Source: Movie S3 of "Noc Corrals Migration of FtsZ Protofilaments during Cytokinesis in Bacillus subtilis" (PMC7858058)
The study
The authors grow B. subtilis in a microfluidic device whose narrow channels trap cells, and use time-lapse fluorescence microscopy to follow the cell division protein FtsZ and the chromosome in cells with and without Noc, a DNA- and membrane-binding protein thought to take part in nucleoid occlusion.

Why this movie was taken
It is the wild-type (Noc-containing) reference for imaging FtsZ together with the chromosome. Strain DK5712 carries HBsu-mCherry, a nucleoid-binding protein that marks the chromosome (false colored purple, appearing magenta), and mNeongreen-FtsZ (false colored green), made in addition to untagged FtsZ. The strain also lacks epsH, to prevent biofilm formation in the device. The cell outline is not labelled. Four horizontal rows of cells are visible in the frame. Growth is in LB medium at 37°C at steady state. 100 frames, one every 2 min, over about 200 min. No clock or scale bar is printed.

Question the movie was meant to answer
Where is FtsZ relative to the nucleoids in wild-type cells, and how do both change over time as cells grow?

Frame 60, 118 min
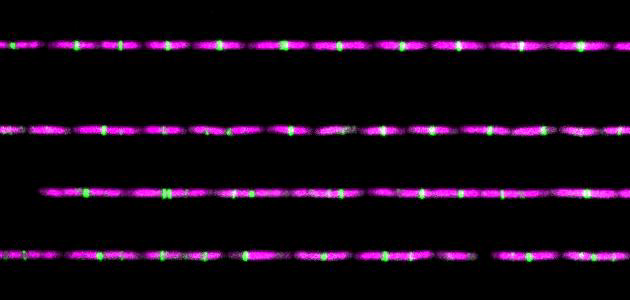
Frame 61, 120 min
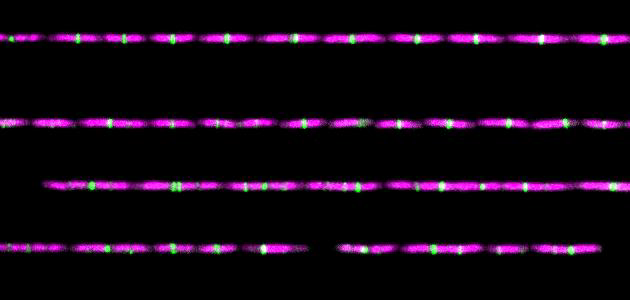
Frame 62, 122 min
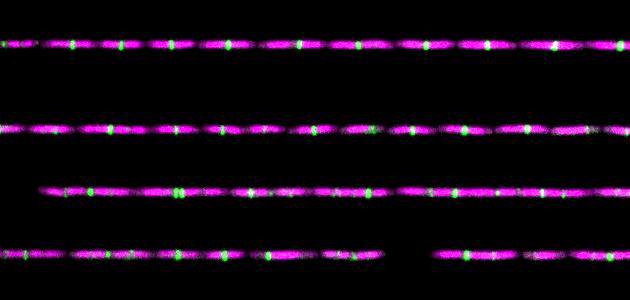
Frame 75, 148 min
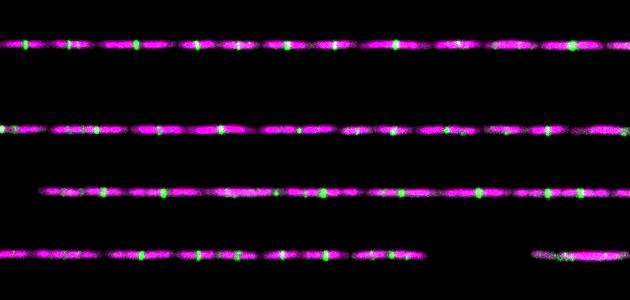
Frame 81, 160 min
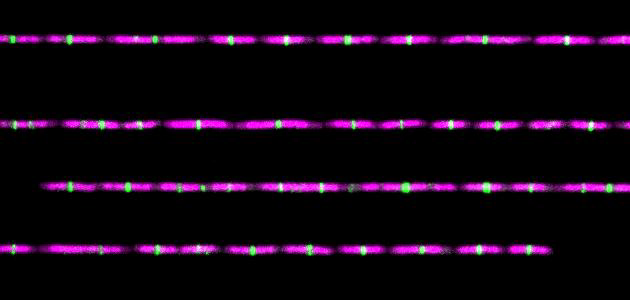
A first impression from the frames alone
Two adjacent FtsZ rings persist about 34 min, move apart as the cell elongates, then shrink in sequence. Seen: two close bands lie over one nucleoid from about 108 to 142 min, separate about as fast as the cell grows, then become dots and fade, one at 142-144 min and the other by 148 min. Established: normally one midcell ring wins, and Min limits extra divisions. Inference: both rings were anchored and perhaps both constricted, giving two septa at one site instead of merging. Separation at the growth rate suggests new wall was inserted between them, which argues against two turns of a contracting helix. The extra mNeongreen-FtsZ copy may favour spare rings.

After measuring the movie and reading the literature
Twin division rings may pinch off a minicell
In one bacterium out of hundreds of division rings examined, two rings formed side by side at mid-cell, drifted apart only as fast as the cell grew, both shrank to dots within minutes of each other, and left what looks like a tiny DNA-poor compartment between the daughter cells.

Bacillus subtilis normally builds one FtsZ ring at mid-cell. In row 3 of this wild-type movie one cell builds two. A broad FtsZ zone at 102-106 min resolves into two bands at 108 min, each as tall as an ordinary ring (10-11 px; median 10).

The spacing grows from 4.8 to 9.8 px between 112 and 144 min while the cell grows from 76 to 148 px. Doubling times are 30 and 33 min, and spacing stays near 6% of cell length. The bands therefore behave as if fixed to the wall and carried apart by growth. A fixed two-turn helix would do the same, so this does not settle the first reader's point. The endings say more: the right band shrinks to a dot and is gone at 146 min; the left follows, with a dot still present at 148-150.

What follows was not in the first report. In frames 83-92 the gap holds a compact dim FtsZ zone between two HBsu minima; 81 control gap profiles show one minimum and almost no FtsZ. Two closed septa around a small DNA-poor compartment would give this. Closure is inferred, because no membrane is labelled. Against a DNA-free compartment, HBsu at its centre rises from 80 to 130 by frame 92, and the object cannot be followed further.

How often? One persistent pair among 260 ring tracks here, none among 423 in wild-type S1 and none among 193 in noc S4; tracks are fragments, not cells. The noc S2 movie gives loose, changing clusters instead. A search for FtsZ trapped in gaps returns this gap for 11 frames and one other 3-frame hit, which on viewing is an off-centre patch in one cell. The cause is untested; the extra FtsZ copy is also in S1, which shows no pair.

In the text passages read and Figs 1, 3, 4, 5 and 6, the source paper does not report it. Its 7% of wild-type cells with 'other' ring appearance (Fig. 6C) could include such pairs unnamed. The nearest opened result is double FtsA rings and rows of minicells in Min mutants, with doublets not seen in wild type. What is left as new is one cell, with Min and Noc present, in which both rings exist before either closes. A membrane dye or fluorescent D-amino acid would test the two septa; counts with native FtsZ only would test the cause.

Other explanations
1) One two-turn helix or coil (about 8%). For: starts as one broad band; a helix fixed to the wall would also separate at the growth rate, so the first reader's argument from separation does not exclude it. Against: clear valley, both turns full height, independent closing 6-10 min apart, two HBsu minima afterwards.
2) One septum plus a second ring that only disassembled (about 15%). For: shrinkage to a dot is read near the resolution limit; spare rings do get disassembled. Against: both go through a bright central dot, then two minima with trapped FtsZ.
3) One ring leaving FtsZ on both new poles (about 3%). Against: two bands resolved from 108 min, over 20 min before either shrinks.
4) Later green zone is FtsZ gathering at one daughter's pole, not a compartment (about 15%; overlaps with 2). For: row 2 frames 58-68 shows an off-centre FtsZ patch in a DNA-poor cell end that the gap search picks up for 3 frames. Against: here it lies between two minima for 11 frames and forms no bright ring.
5) Drift, splice or ghosting (<2%). Against: neighbouring rings are single in the same frames; spacing grows smoothly.

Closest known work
Nearest opened: PMC2844427 (van Baarle & Bramkamp 2010, passages). FtsA-YFP bright bands become double rings in minJ and minCD mutants, with up to four minicells in a row; doublets were not seen in their wild type. Same: double rings and minicells at a used site. Left as new here: Min and Noc present by genotype, both rings present before either closes, followed every 2 min, n = 1.
PMC7078482 (passages): same device; minD polar rings persist and make minicells after division; wild type has several rings per compartment only as pole plus mid-cell.
PMC7858058 (source): noc rings split loosely and migrate; differs from two tight fixed bands.
PMC8079713 (passages): broad nascent zone condenses to a thin ring; possible origin, no doublet in passages returned.
PMC10780868 and PMC3310732: opened by keyword, nothing matching returned.
Ward & Lutkenhaus 1985 (extra FtsZ gives minicells in E. coli): seen only in a reference list, not opened. Older B. subtilis papers outside the open collection were not searched.

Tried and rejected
Absolute-threshold search: 480 pair-frames in S2, loose clusters on viewing, not counted. Row 2 frames 96-99 pair in the main movie (12-13 px) not kept by checks or 40. Row 2 frames 62-64 gap-FtsZ hit: viewed, off-centre patch, not a compartment between two cells. Row 4 green smears (frames 22-25, 63, 68) lie at edges of fast-moving cells, probably movement between colour exposures. First run of the flow-linked search returned no output; repeated as a check. Separation as proof against a helix: insufficient. Growth of the compartment: HBsu minima are not septa, no claim. Pixel size not found, lengths in pixels.

